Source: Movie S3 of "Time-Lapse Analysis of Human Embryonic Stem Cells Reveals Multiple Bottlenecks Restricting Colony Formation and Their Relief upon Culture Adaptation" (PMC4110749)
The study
The authors film single human embryonic stem cells after plating, track each cell and its progeny, and compare karyotypically normal sublines with culture-adapted, karyotypically abnormal ones, with or without the ROCK inhibitor Y-27632.

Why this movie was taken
It is the drug-treated condition for the normal subline H7.s14. Cells were sorted for SSEA3, a surface marker of the undifferentiated state, plated as dissociated single cells at low density and treated with Y-27632. The greyscale images show no fluorescent marker. Yellow circles and numbers 1–19 mark the initial plated cells; a label of C plus numbers names a colony by its originating cell or cells. Lineage trees reconstructed from the tracking appear below the image in the final view, with plating time in hours running downward; red crosses mark cell death. One image was taken every 10 min for 72 h from plating; the clock is printed in the image. Scale not given.

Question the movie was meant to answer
What does each plated cell, and any progeny, do over 72 h in Y-27632: does it survive, move, divide or die, and when?

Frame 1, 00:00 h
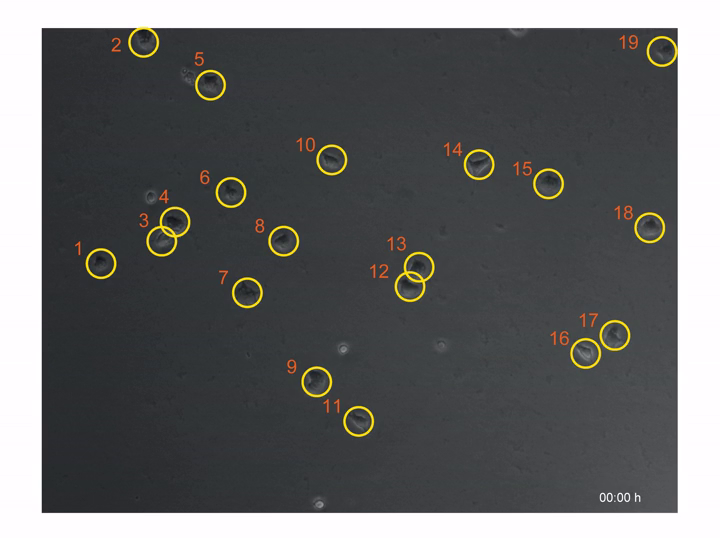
Human embryonic stem cells are epithelial cells that normally live in tight colonies, joined by E-cadherin and anchored to matrix through integrins. Sorting for SSEA3 selected undifferentiated cells, and dissociation stripped away their neighbours. In other studies, that loss of contact drives Rho/ROCK signalling to over-activate myosin II, so the cortex contracts, blebs violently and often commits the cell to apoptosis. Y-27632 blocks ROCK and relaxes this contraction, which should favour attachment and spreading. The experiment asks how far that rescue goes: whether each karyotypically normal cell survives, moves, meets others and enters division, and whether a colony comes from one founder or several.

At time zero, the 19 tracked cells are sparse and mostly solitary. Many already look low in contrast, with irregular or angular outlines (cells 14 and 16, for example), suggesting that they have attached and begun to flatten; none shows obvious blebbing at this resolution. Cells 3 and 4, and 12 and 13, lie close enough to touch or soon meet, and 16 and 17 are near neighbours, so joint colonies are possible. The small, bright, round bodies left untracked, and the granular cluster beside cell 5, are probably dead cells or fragments from dissociation. A single frame cannot show motility or cell-cycle stage.

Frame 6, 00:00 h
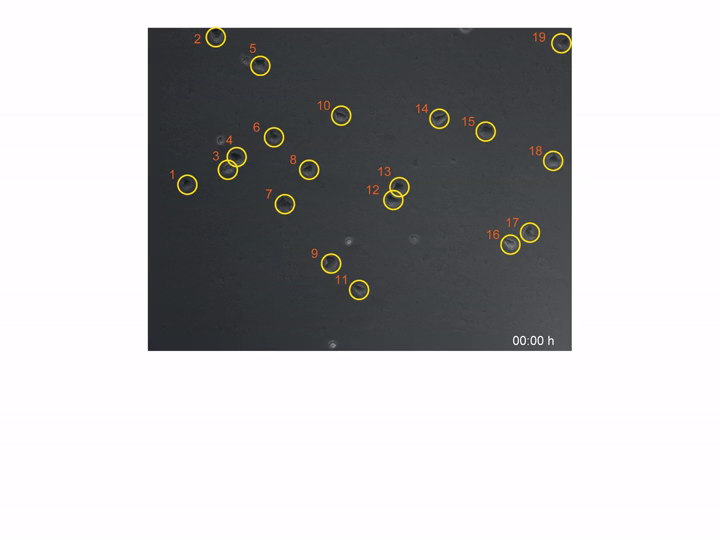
The cells have not changed: the clock still reads 00:00 h, and all 19 keep the same arrangement and the same neighbours. The field has only been redrawn smaller, so the apparent convergence of the cells is not migration, and their smaller outlines are not contraction or loss of spreading.

This frame therefore adds no evidence about survival, movement or division, and the starting state stands: sparse cells, mostly without neighbours, with 3 and 4 and 12 and 13 as the closest pairs. If the irregular, low-contrast shapes do mean attachment, the cells had probably begun gripping the matrix through integrins before this first image, since spreading usually takes longer than a moment after plating. Whether the close pairs form E-cadherin contacts, and whether ROCK inhibition keeps the isolated cells alive, can only be judged once the clock advances.

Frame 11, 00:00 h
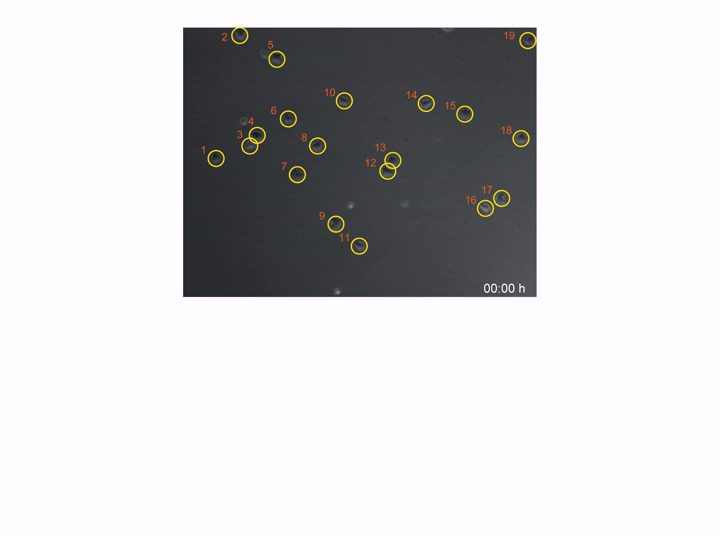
The cells are still in their starting state: the clock again reads 00:00 h, and all 19 keep the same neighbours and relative spacing as the field is redrawn smaller. No time has passed for Y-27632 to show an effect, so nothing here bears on survival, movement or division.

Attachment at time zero remains an inference. The pointed, angular outline of 14 and the lack of the bright halo that surrounds the loose round bodies favour it, but several cells, such as 8, 9 and 13, show a dark part beside a paler edge, which relief-type contrast can produce in a rounded cell as well as a flattened one. Firmer evidence would be outlines that widen or extend protrusions once the clock runs. The cells in pairs 3 and 4, and 12 and 13, remain close, but adhesion between them cannot be seen.

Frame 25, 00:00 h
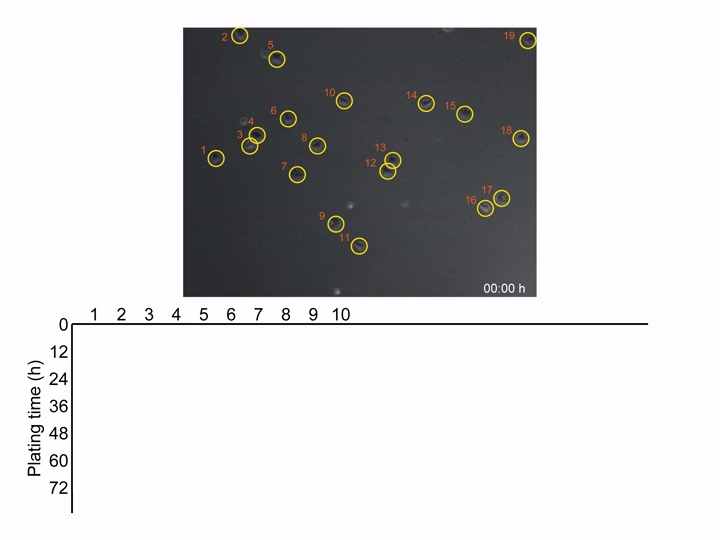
The cells have not changed: the clock still reads 00:00 h, and all 19 keep their positions and neighbours, so survival, movement and division remain untested.

What is new is the empty lineage chart, on which founders 1 to 10 are listed so far against 0 to 72 h of plating time. Each founder gets its own entry, including the close neighbours 3 and 4. That matters biologically because a colony can grow by division of one cell or by separate cells meeting and adhering, and only separate ancestry tells these apart. Once drawn, a founder's line will show how long it lasts before its first division or death. A long delay could reflect recovery from dissociation and re-attachment, or the cell-cycle stage at plating; the chart alone would not separate these. No branch or death cross is present yet, so no fate can be read.

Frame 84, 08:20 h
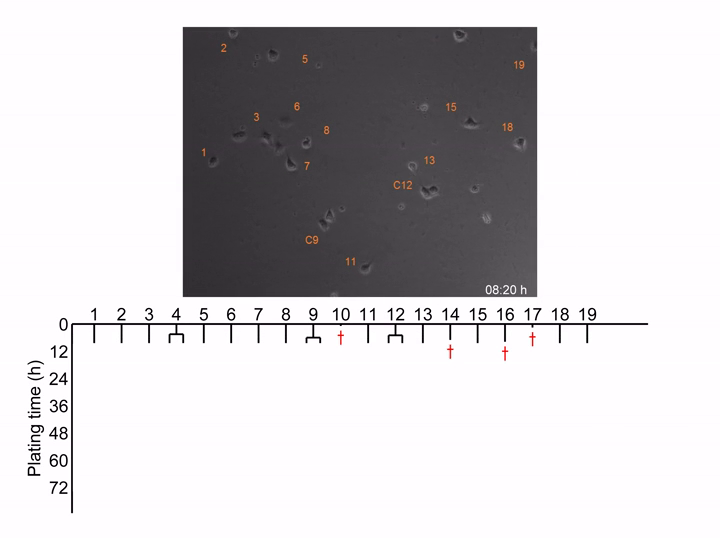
The cells have sorted into early deaths, early divisions and survivors that have not yet divided. ROCK inhibition has therefore not rescued every normal cell: the chart marks 10 and 17 dead by 01:50 and 14 and 16 by 08:20, leaving 15 of 19 founder lines alive. Cell 16 had elongated and put out protrusions before shrinking to a bright remnant, and 14 rounded up and shed fragments, so attachment alone does not secure survival. Both look apoptotic, though no death marker confirms it.

Cells 4 and 12 divided between 03:30 and 05:00, and 9 by 06:40. Division this soon suggests they were plated in late S or G2 and kept cycling despite dissociation.

Survivors such as 7, 15 and 18 change shape and shift position, which now supports attachment. Cells 12 and 13 touched for hours, but 13 now lies rounded and just apart from 12's paired daughters, so the contact has not held them together continuously; a gap this small could close again. Cell 13 may be stressed, but is still scored alive.

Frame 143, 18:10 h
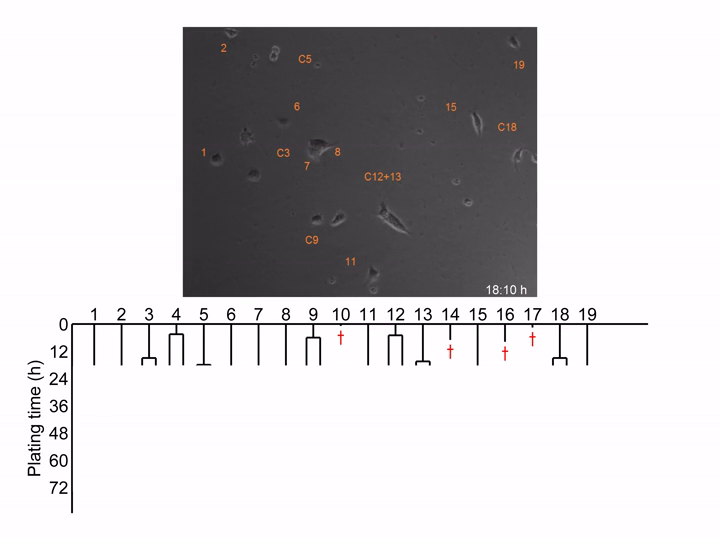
The surviving cells have moved from recovery into proliferation and aggregation: no founder has died since 08:20, and four more have divided, 3 and 18 near 14:50, 13 by 16:30 and 5 just before 18:10. Cells 3 and 18 were bright and rounded around their division times, and 5's daughters are still a rounded pair, consistent with mitosis. These later first divisions could reflect plating earlier in the cycle or slower recovery. Eight survivors remain undivided, and no daughter has divided again.

Cell 13's separation was brief: it was back against 12's daughters by about 09:00, moved and compacted with them, then divided within the group. That makes C12+13 a two-founder colony. Cells 3, 7 and 8 also met by about 10:20 and drew together near 15:00. E-cadherin probably links them, although no adhesion molecule is visible; in mouse embryonic stem cells, blocking Rho or ROCK weakens cell-cell junctions (PMC2500174), so these contacts may be looser than normal. By contrast, 9's daughters moved apart and near again without compacting, so shared ancestry does not ensure cohesion.

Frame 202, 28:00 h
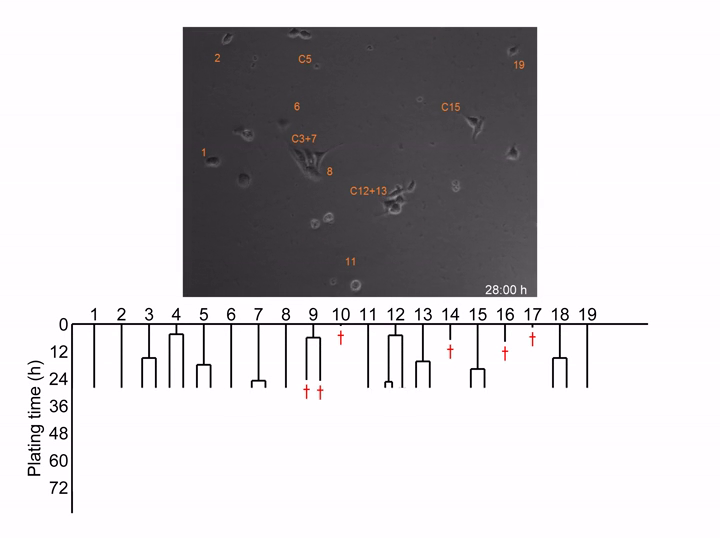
The cultures are still proliferating, but one lineage has been lost after division. Cell 15 divided at about 19:50 and 7 at about 24:40. One of 12's daughters divided by 26:20, the first second-generation division, giving a cycle of roughly 20 h, so at least this daughter has resumed cycling.

Cell 9's daughters touched between about 19:50 and 23:10, then rounded and shrank; both were scored dead by 26:20, nearly 20 h after birth. Such delayed, nearly synchronous death points to inherited damage or shared local stress rather than acute dissociation injury, and sibling contact did not prevent it.

Cell 7 divided within its aggregate with 3's daughters, making C3+7 another multi-founder colony; it then spread and sent out long protrusions. C12+13 has loosened from a compact streak into a ragged cluster, as low actomyosin tension under Y-27632 might allow.

Fourteen founder lineages persist, six still undivided. Cell 11 has just turned bright and round after being spread, so mitosis and death are both possible.

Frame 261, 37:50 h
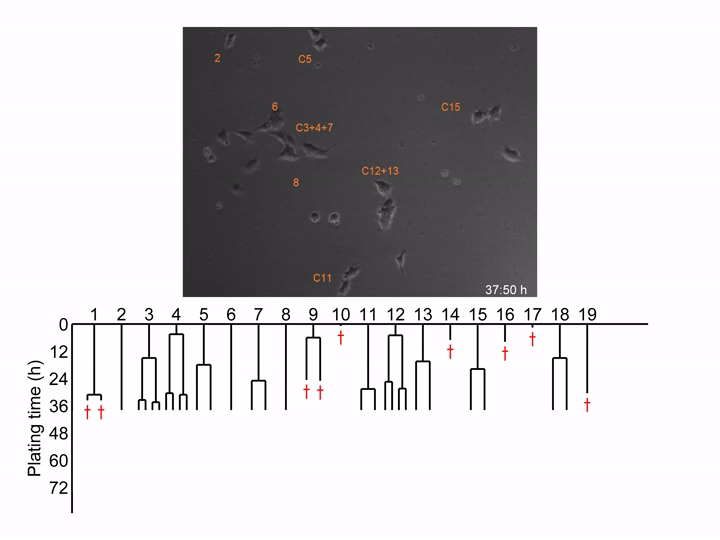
The population is now expanding mainly through second divisions, while losses continue among late or non-dividing founders. Cell 11's rounding proved to be mitosis: it divided by 29:40, as did 12's second daughter. Both of 4's daughters divided by 31:20 and both of 3's by about 34:30. Cycles range from about 19 h in 3's line to 26 h in 4's, yet sisters divide within a few hours of each other, suggesting inherited timing.

Cell 1 finally divided near 31 h, but its daughters shrank to bright spheres and were scored dead by 34:30, perhaps from damage carried through mitosis. Cell 19 died undivided by 31:20. Twelve founder lineages remain, with 2, 6 and 8 undivided.

Part of 4's progeny linked to the neighbouring aggregate through stretched processes, forming C3+4+7 by 36:10, while others separated and stayed solitary. C12+13 has compacted again, with one cell drawn out at its edge. ROCK-inhibited colonies therefore grow by both division and recruitment, and keep rearranging.

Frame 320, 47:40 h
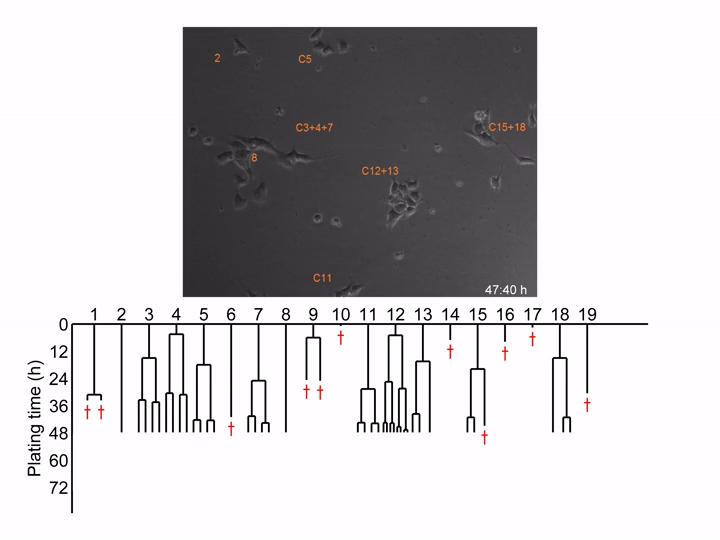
The population has entered a burst of division, and some lineages are speeding up. The tree shows both daughters of 5, 7 and 11 dividing between about 40 and 44 h. Line 12 starts a third round: two of its four granddaughters divide near 44 h and the other two by about 47 h, after roughly 17–18.5 h, against 20–24 h in its previous round. Line 11 is faster still at about 15 h, against roughly 24 h in line 5, so the fastest cells have probably recovered fully from dissociation.

Matched timing between sisters is not general: only one daughter each of 13, 15 and 18 divided, and 15's other daughter died near 45 h. Cell 6 died undivided by 41:10 despite lying beside C3+4+7. Eleven founder lineages remain, with 2 and 8 undivided.

Progeny of 15 and 18 met by 44:20 and are now linked by a long, thin process as C15+18. C12+13 has thickened from a streak into a broader cluster, consistent with division outpacing dispersal, while C3+4+7 keeps loose, stretched margins.

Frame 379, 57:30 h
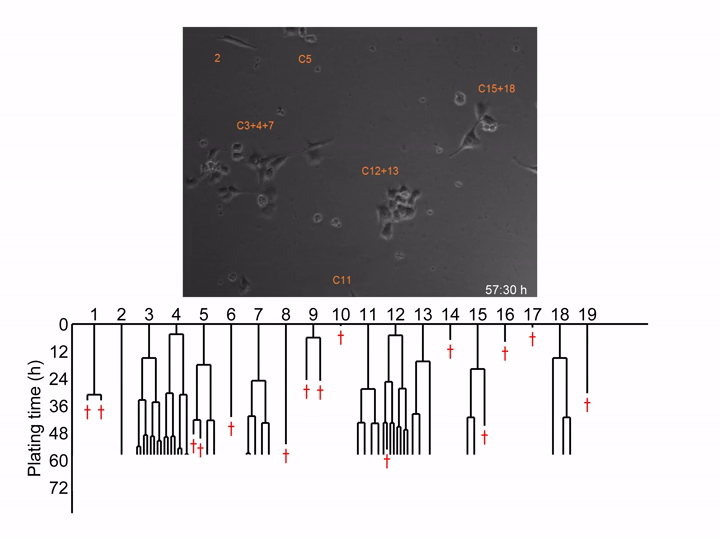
The population is still growing, but almost all of the growth comes from a few fast families. In lines 3 and 4, six of eight granddaughters divide between about 49 and 54.5 h and the last two, both in line 4, near 55 and 57 h. Line 3's cycle has shortened to about 15–18 h in most of these cells. Line 4 has split: one branch now cycles in about 20 h, while the other still takes about 24–26 h. Line 7 begins its third round near 57 h. Line 11 and the 13, 15 and 18 families add no divisions; one daughter each of 13 and 18 has gone over 40 h undivided, which could be a very long cycle or an arrest.

Two sisters in line 5 died by 49:20 and 51:00, within about 9 h of birth, while their cousins survive, perhaps because of damage passed on by their mother. Cell 8 died undivided by 54:10 despite its neighbours, and one of 12's descendants by 55:50. Ten founder lineages remain; only 2 is undivided, now spindle-shaped.

C3+4+7 gathered, then split into loose groups by 57:30, while C12+13 stayed together even as a cell stretched out and drew back. Cohesion under Y-27632 therefore differs between colonies.

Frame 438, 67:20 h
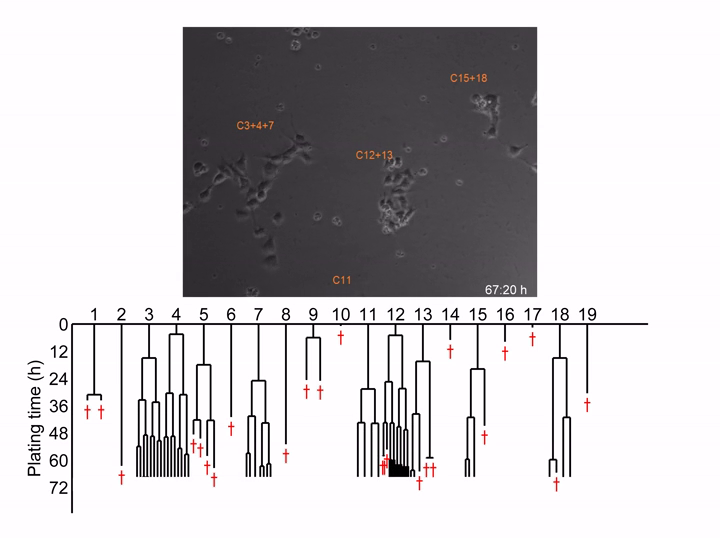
The population is diverging further: line 12 multiplies while weaker lineages fail. Six of line 12's descendants enter a fourth round between about 60 and 63 h, cycling in roughly 16 h. Another divided near 57:50, but both its daughters were scored dead at once, so even the fastest line loses cells around division. Line 7 adds third-round divisions, but line 11 has gone about 24 h without dividing, so its early fast pace has not held.

The slow daughters of 13 and 18 finally divided near 59–60 h, after more than 40 h. Both of 13's new cells died almost at once, and one of 18's by 65:40, so the delay may reflect damage or a checkpoint, though no marker tests this. Line 13 survives through its other branch, where one cell divided near 64:40 and its sister died at 65:00. Cell 2 died undivided by 62:30, and line 5 was extinct by 64:00, leaving eight founder lineages.

C3+4+7 reconnected into branching chains, then partly separated again; C12+13 lengthened as it grew, and C15+18 spread and then drew together. ROCK inhibition thus leaves colonies loose and motile, without preventing late death.

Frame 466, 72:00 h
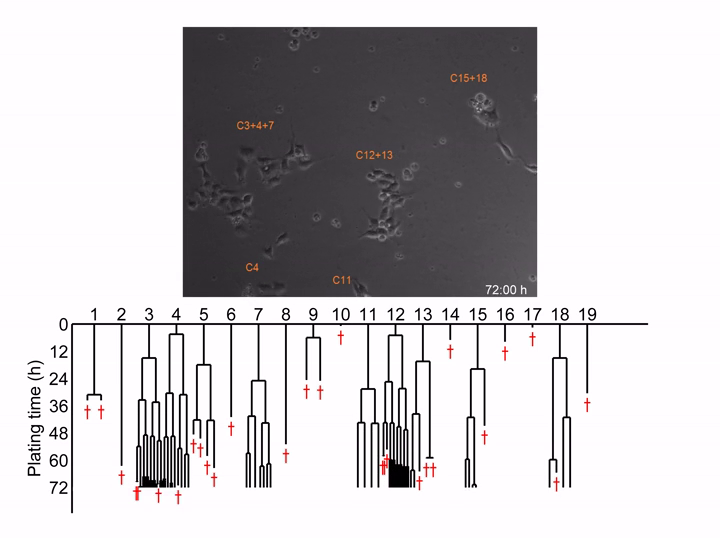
Lines 3 and 4 have entered a fourth round of division from about 68 h, after cycles of roughly 18-20 h. Line 12 is no longer the only family to reach this round, but at least four of 3's and 4's descendants die between about 69 and 71 h, so rapid proliferation and death run together. In line 15, a granddaughter divides near 71 h, about 11 h after her sister; line 11 has gone about 28 h undivided.

C3+4+7 breaks from chains into two clusters, and some of 4's progeny separate as C4. C12+13 narrows at its middle, while C15+18 draws in apart from a stretched cell trailing from it. Low actomyosin tension probably still allows this.

At 72 h, eight of 19 founder lineages survive. Eight founders died undivided, and 1, 5 and 9 lost all their daughters. Y-27632 therefore permits growth from single cells without ensuring it, and the untreated comparison is needed to measure rescue.

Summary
Human embryonic stem cells are epithelial cells that normally depend on neighbours and matrix. In other work, dissociation over-activates ROCK-driven myosin contraction and triggers death, which Y-27632 counters. Here the 19 normal founders responded very unevenly. Cells 10, 17, 14 and 16 died by 08:00, while 4, 12 and 9 divided by 06:00, probably having been plated late in the cycle. Most other dividing founders first divided between about 15 and 25 h, and 11 and 1 near 28–31 h. Second divisions spread from about 25 h. Line 12 then shortened its cycle from 20–24 h to about 16–18 h and entered its main fourth round near 60–63 h; lines 3 and 4 followed from about 68 h. Meanwhile cells moved, met and formed mixed-founder colonies C12+13, C3+4+7 and C15+18, which stretched, split and drew together again, as low actomyosin tension could allow. Deaths continued to about 71 h, leaving eight founder lineages.

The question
The movie answers division and death clearly, and movement partly. Eight founders died undivided: 10 at 00:50, 17 at 01:30, 14 at 07:00, 16 at 07:50, 19 at 30:30, 6 at 41:00, 8 at 53:00 and 2 at 62:30. Eleven divided; 9, 1 and 5 lost all progeny by 25:00, 33:40 and 63:30. Lineages 3, 4, 7, 11, 12, 13, 15 and 18 survived to 72:00. The 28:00, 47:40 and 72:00 trees show this, although late branches of 3, 4 and 12 are too crowded to count. The images show migration and colony merging, but no tracks measure speed. This movie has no untreated cells. In a companion movie of the study that appears to show untreated normal cells, 11 of 18 founder lines were alive at 12 h and 2 of 18 at 72 h, against 15 and 8 of 19 here. That suggests a real but incomplete benefit, from one small field each.

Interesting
First, late first division went with failure. Of the six founders undivided at 28:00, only 11, which divided soon after, left survivors. Long delay may mark unrepaired damage or arrest. I am moderately confident, given few cells; a cell-cycle reporter with DNA-damage and caspase markers in a larger cohort would test it.

Second, death often followed division. Both daughters of 1 and 9 died, and a daughter of 13 waited over 40 h, then produced two cells that died almost at once, as did both daughters of a line 12 cell near 58 h. Mitotic errors or inherited damage could explain this; in other work, mitotic errors are frequent in human pluripotent cells and mitotic arrest kills them quickly (PMC6411485). The pattern is clear but the cause is uncertain; a live histone reporter could reveal missegregation.

Third, colonies kept splitting and rejoining through long processes, C3+4+7 most strikingly, while C12+13 stayed more cohesive. In mouse embryonic stem cells, blocking Rho or ROCK weakens cell-cell junctions (PMC2500174), so the drug itself may loosen colonies; adhesion may also differ between lineages, or crowding may stabilise contacts. I am confident of the behaviour but not its cause; E-cadherin imaging during Y-27632 washout would help.

